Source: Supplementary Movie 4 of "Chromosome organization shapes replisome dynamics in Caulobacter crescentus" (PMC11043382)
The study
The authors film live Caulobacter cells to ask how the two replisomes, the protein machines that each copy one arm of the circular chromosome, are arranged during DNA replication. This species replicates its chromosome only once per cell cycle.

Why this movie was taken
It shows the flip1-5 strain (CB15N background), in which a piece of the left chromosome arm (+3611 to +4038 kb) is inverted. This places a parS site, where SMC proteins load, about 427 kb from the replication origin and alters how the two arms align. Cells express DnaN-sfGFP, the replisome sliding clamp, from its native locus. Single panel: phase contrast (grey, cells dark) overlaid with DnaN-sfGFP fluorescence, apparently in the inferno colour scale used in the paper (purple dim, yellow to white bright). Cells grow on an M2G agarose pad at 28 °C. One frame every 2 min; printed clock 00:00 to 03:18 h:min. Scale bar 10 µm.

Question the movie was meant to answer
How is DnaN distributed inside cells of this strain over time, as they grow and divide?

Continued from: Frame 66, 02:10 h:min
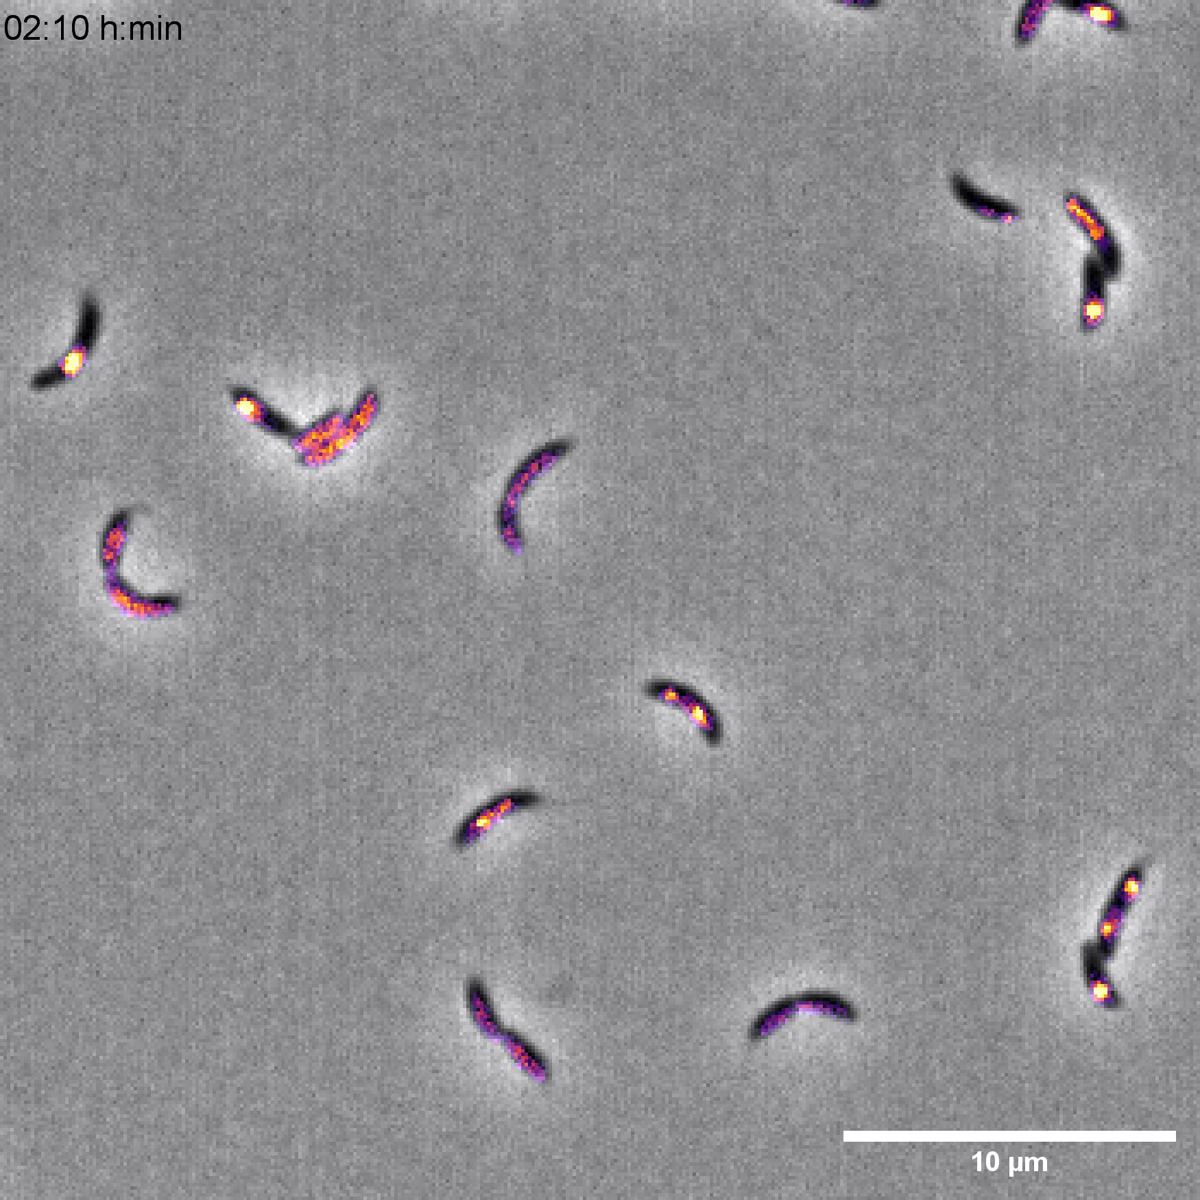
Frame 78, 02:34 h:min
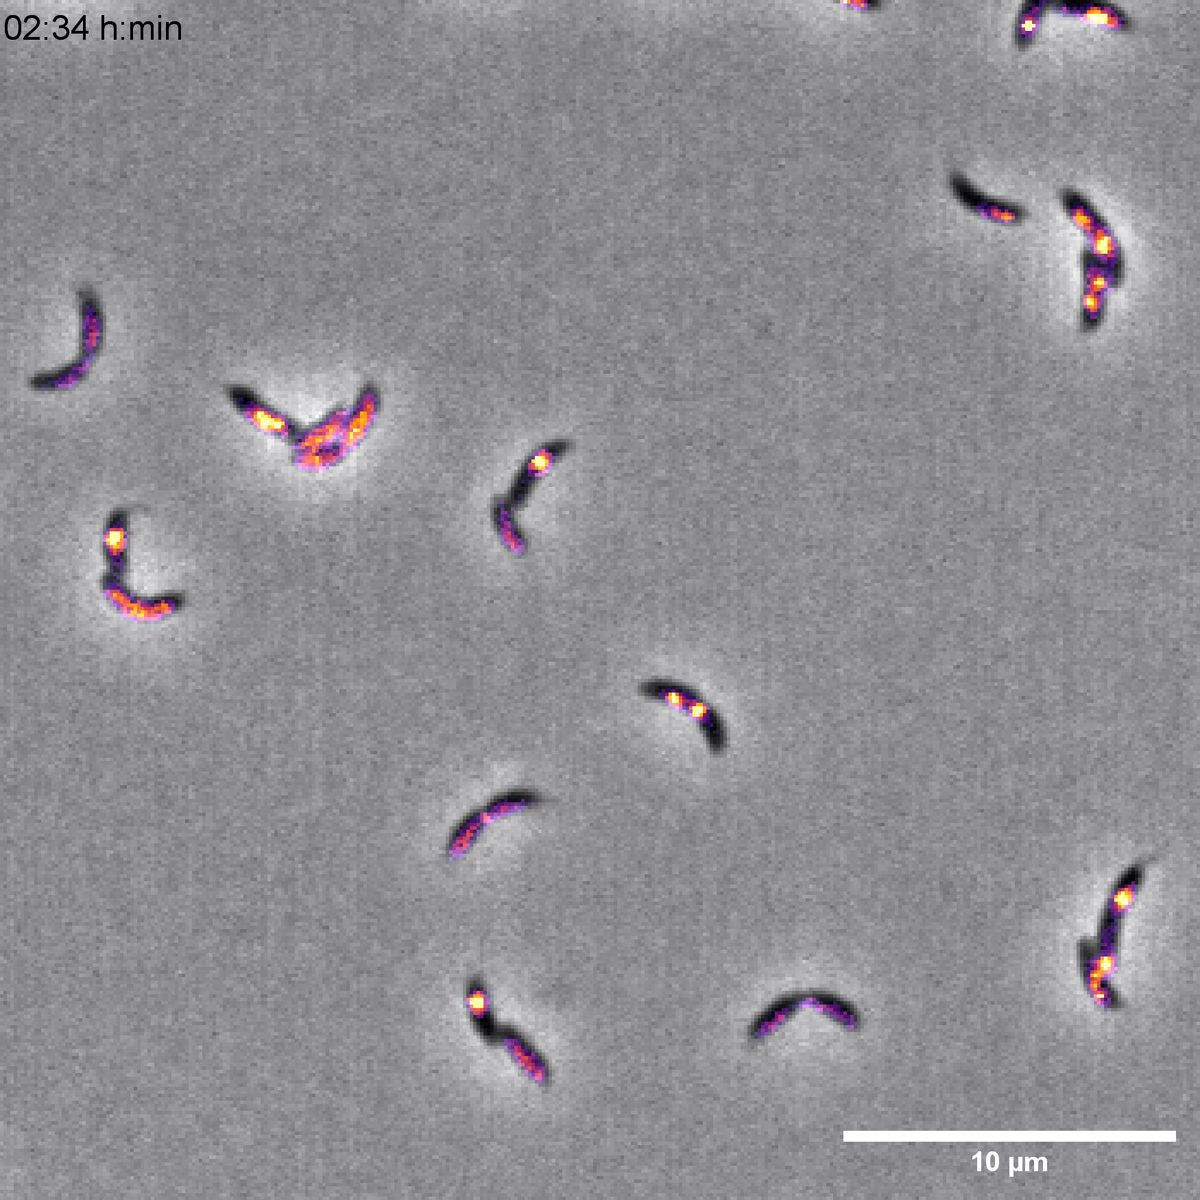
Two more rounds end well before their cells divide, each from a single merged focus. The short curved cell shows the sequence most clearly: its two replisomes, still separate at 02:18–02:22, fuse into one intense focus by 02:26, and its clamps are dispersed by 02:34 as the cell pinches. The cell at the field's edge, whose pair had joined at 02:00, keeps one bright focus until 02:14 and is diffuse by 02:16, so clamps can stay loaded for about 15 min after the replisomes meet.

Dividing cells restart on one side only. One half gathers DnaN in the bottom cell by 02:22, the central curved cell by 02:30 and the bent cell by 02:32, roughly 25–40 min after each finished, while the partner half stays diffuse. In the bent cell the early half bears a visible stalk, so it is the stalked daughter, as the others probably are. The top-edge cell's late half finally initiates by 02:34, about 50 min after its sister.

In the upper dividing cell, both daughters now resolve two foci, about 1 and 0.7 µm apart, so separation recurs in the next generation. The long cell's early half stretches its pair to about 2 µm by 02:26, and even the dim small cell resolves two foci nearly 1 µm apart. The short central cell's pair repeatedly changes spacing without terminating, which argues for a loose tether. The arched cell only deepens its constriction.

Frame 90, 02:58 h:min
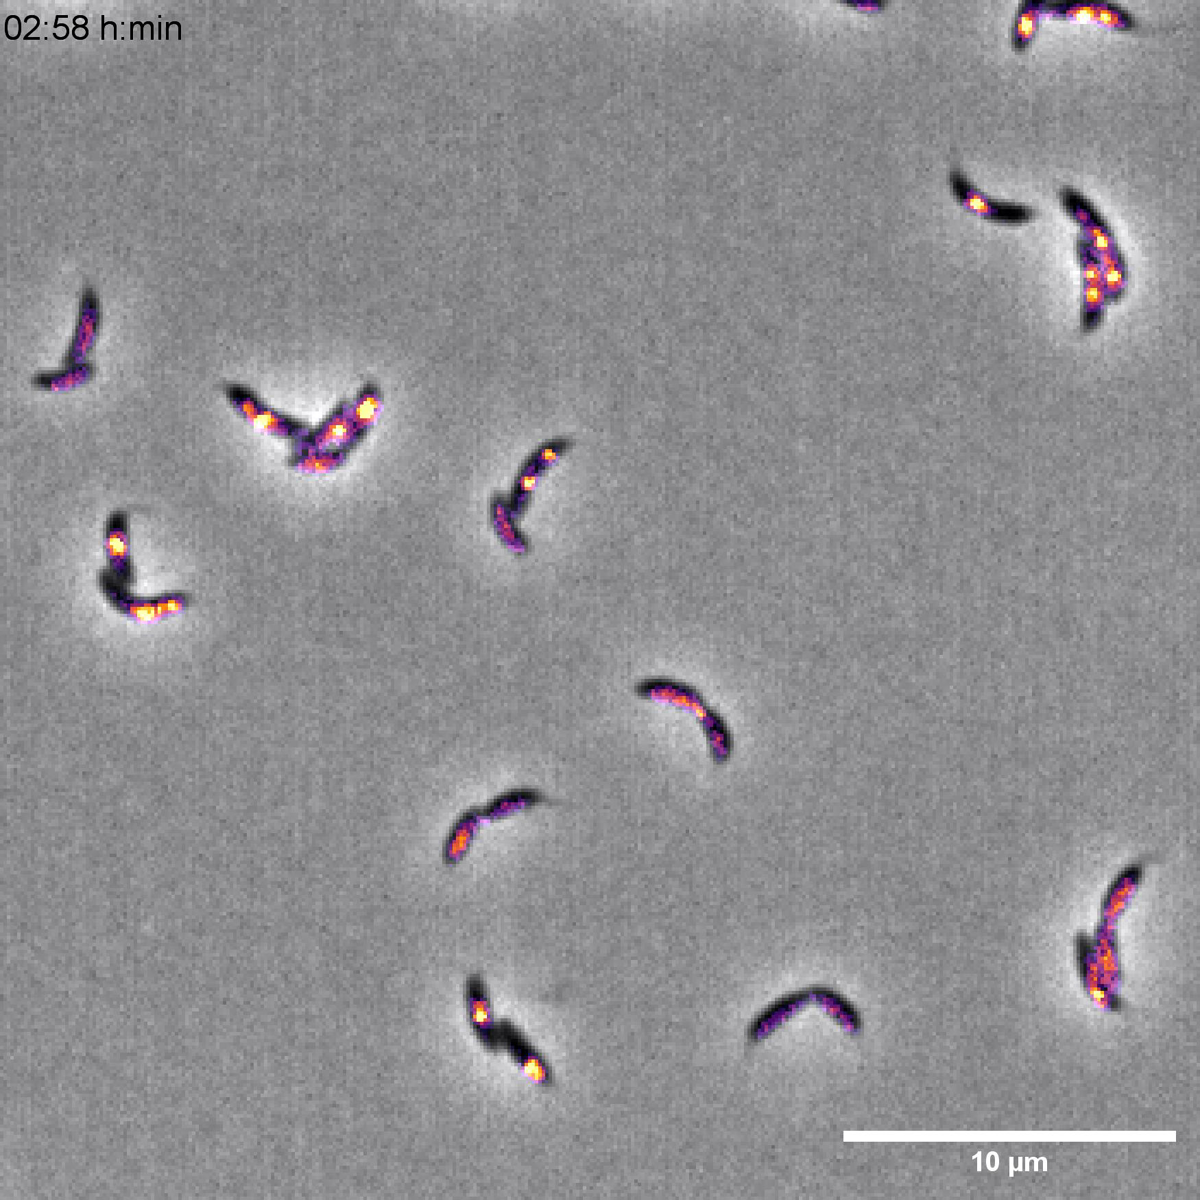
Two more cells confirm that separated replisomes reunite before synthesis ends. The short central cell's loosely spaced pair becomes one focus near midcell by 02:46, its DnaN disperses by 02:50, and the cell then constricts; having started at 01:18, its round took about 90 min. The long cell's early half, which bears a stalk, does the same, with widely spaced foci giving way to one midcell spot at 02:48–02:50 and diffuse clamp by 02:52–02:54. The dim small cell's pair, still about 0.8 µm apart at 02:50, also gathers into one bright focus from 02:52, but its clamps are not yet released.

Other daughters start copying. The V's second half gathers DnaN at its outer pole by 02:42, and an inner daughter has a focus by 02:58. The bottom cell's partner initiates by 02:44, some 22 min after its sister. The bent cell's partner lags by only about 4 min, so daughter delays vary, and its focus spreads into a pair or cluster by 02:50.

The central curved cell's new focus has split to about 1 µm, roughly half an hour after initiation. The arched cell remains diffuse nearly an hour after finishing, so neither of its halves has restarted yet.

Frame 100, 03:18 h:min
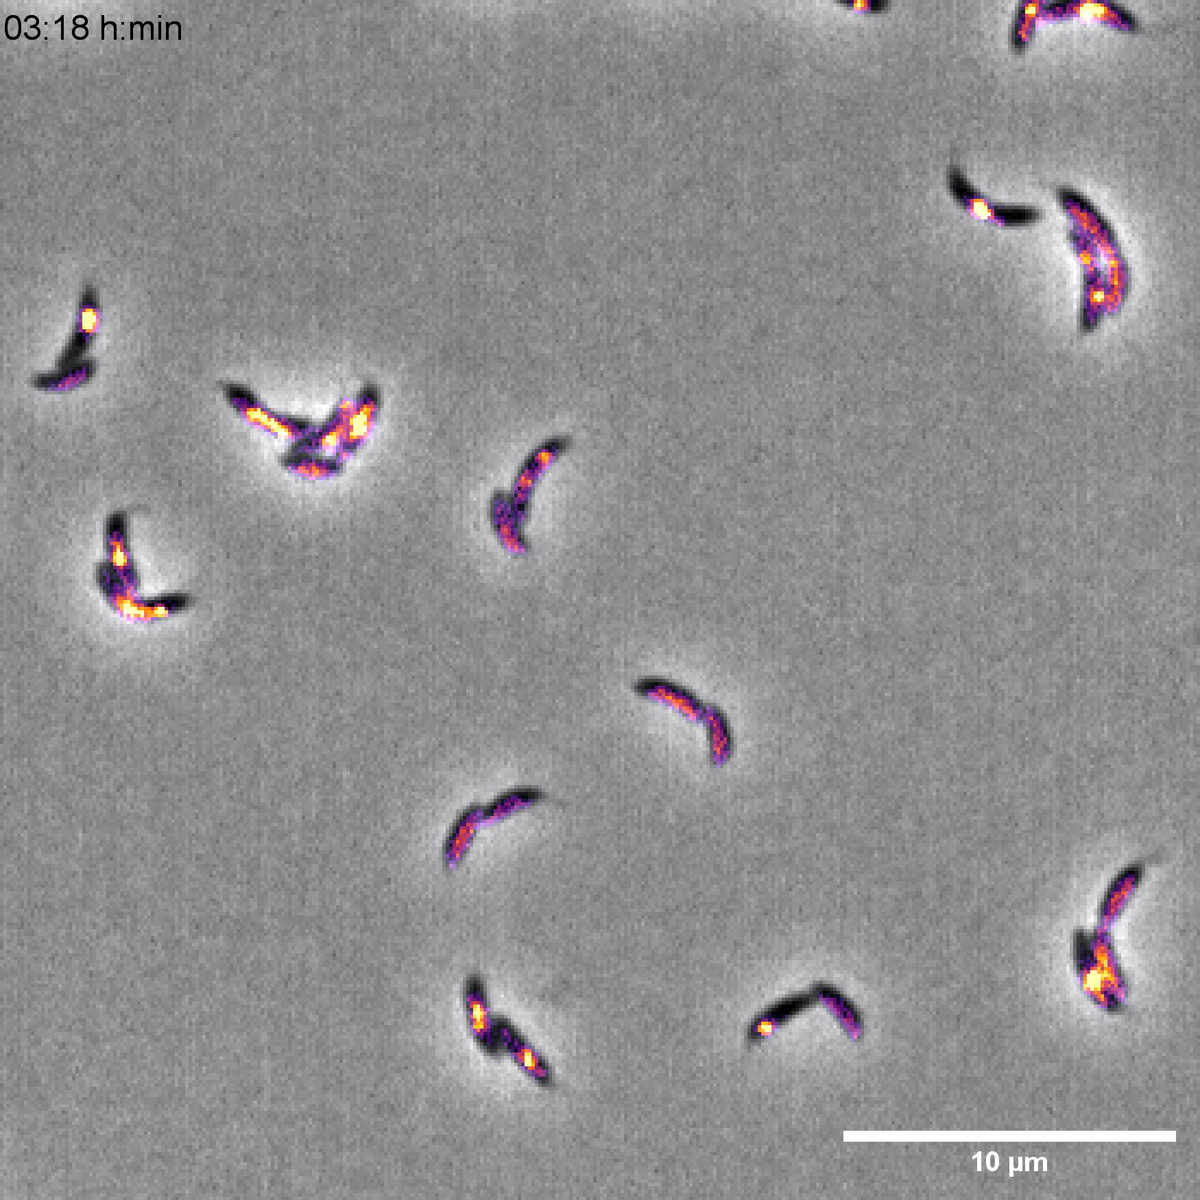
The arched cell and the field-edge cell start new rounds in one daughter each. Both have a focus by 03:02, roughly 58 and 45 min after finishing, while the joined partner keeps diffuse DnaN, so the halves are probably already sealed apart.

In the upper dividing cell, the daughter that started at about 01:54 finishes: its clamps gather into one intense focus at 03:06–03:12, then spread along it from 03:14, a round of about 80 min. Its sister, which started slightly earlier, probably still holds two foci at 03:18, although the two bodies overlap. One top-edge half, copying since 01:44, also draws two foci into one cluster and may be close to ending.

In the V's outer daughter, DnaN alternates between one elongated mass and two foci, again suggesting loosely tethered replisomes. The dim small cell, whose pair had come apart to nearly 1 µm, keeps one gathered cluster but has not released its clamps after 100 min. Visible separation is therefore common in flip1-5 but variable in extent; the arched cell's foci, for instance, rarely parted beyond 0.7 µm. In the study's wild-type movie, replicating cells mostly keep one focus and seldom exceed 0.7 µm, so wide separation goes with the inversion, although this movie does not report arm alignment itself.

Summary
Caulobacter copies its circular chromosome once per cycle with two replisomes, one per arm. Their loaded clamps make DnaN foci, while free DnaN fills the cytoplasm. At 00:00 most cells had diffuse DnaN. From 00:06 to 00:44 many initiated, gathering DnaN into a focus, often near a pole, within a few minutes. Single foci later resolved into two, typically about 1 µm apart and up to about 2 µm in the bent cell (01:32) and the long cell's early half (02:26). Spacing fluctuated, so the replisomes seem loosely tethered.

Pairs then usually came together near midcell, probably as the replisomes neared the terminus. The merged focus lasted about 4–16 min (bent cell from 01:48, field-edge cell from 02:00), and DnaN then became diffuse within about 2–4 min. Most rounds followed from start to finish took roughly 80–95 min, but the short curved and arched cells needed about 113 and 118 min. Cells then constricted with diffuse DnaN. New rounds began in one daughter compartment first, the stalk-bearing one where a stalk is visible (bent, long and V cells), and partners followed about 4–50 min later where seen. At 03:18 the cells were again unsynchronised.

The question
In flip1-5, DnaN passes from diffuse to one focus, often to two separated foci, back to one near midcell, then to diffuse before division. Growing daughters repeat the early steps, and some repeat the whole sequence. The distribution over time is answered clearly: diffuse cells at 00:00, separated pairs at 00:52 and 01:44 (bent and central curved cells) and 02:34 (short central cell), and diffuse, constricting cells at 02:34 and 03:18.

Why the replisomes separate is only partly addressed. In the study's wild-type DnaN movie, foci were more than 0.7 µm apart in about 3% of replicating-cell frames (seven cells), against about 28% here (eight cells), so wide separation goes with the inversion. In this strain SMC aligns the arms from the relocated parS (PMC5583512), which fits, but parS and SMC are unlabelled, and some cells (arched, bottom) show mostly one focus. Overlapping daughters blur late counts.

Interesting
First, replisome pairs repeatedly separate and approach before their final merger (bent cell; V's first half). The arms may act as an elastic tether rather than a fixed bridge. I am fairly confident of the motion, less of the cause. Leftover clamps are unlikely to be the whole story, because SSB foci also part and rejoin in the study's flip1-5 SSB movie. Labelling both arms alongside DnaN, with faster imaging and SMC depletion, would test this.

Second, daughters differ widely in restart delay, from about 4 min (bent cell) to about 50 min (top-edge cell). Swarmer differentiation, or the timing of CtrA loss and DnaA activity, may vary. I am moderately confident, because a stalk identifies the early half in only some cells; a CtrA reporter and stalk staining would test it.

Third, round length varies between cells on the same pad: about 80 min in the V's first half, 118 min in the arched cell, and still unfinished at 100 min in the dim small cell, whose pair had separated to nearly 1 µm and regathered by 02:52. Low clamp supply might slow copying, but the equally dim field-edge cell finished in about 94 min. My confidence is low with so few cells; relating DnaN level and focus spacing to round length across many cells would test it.

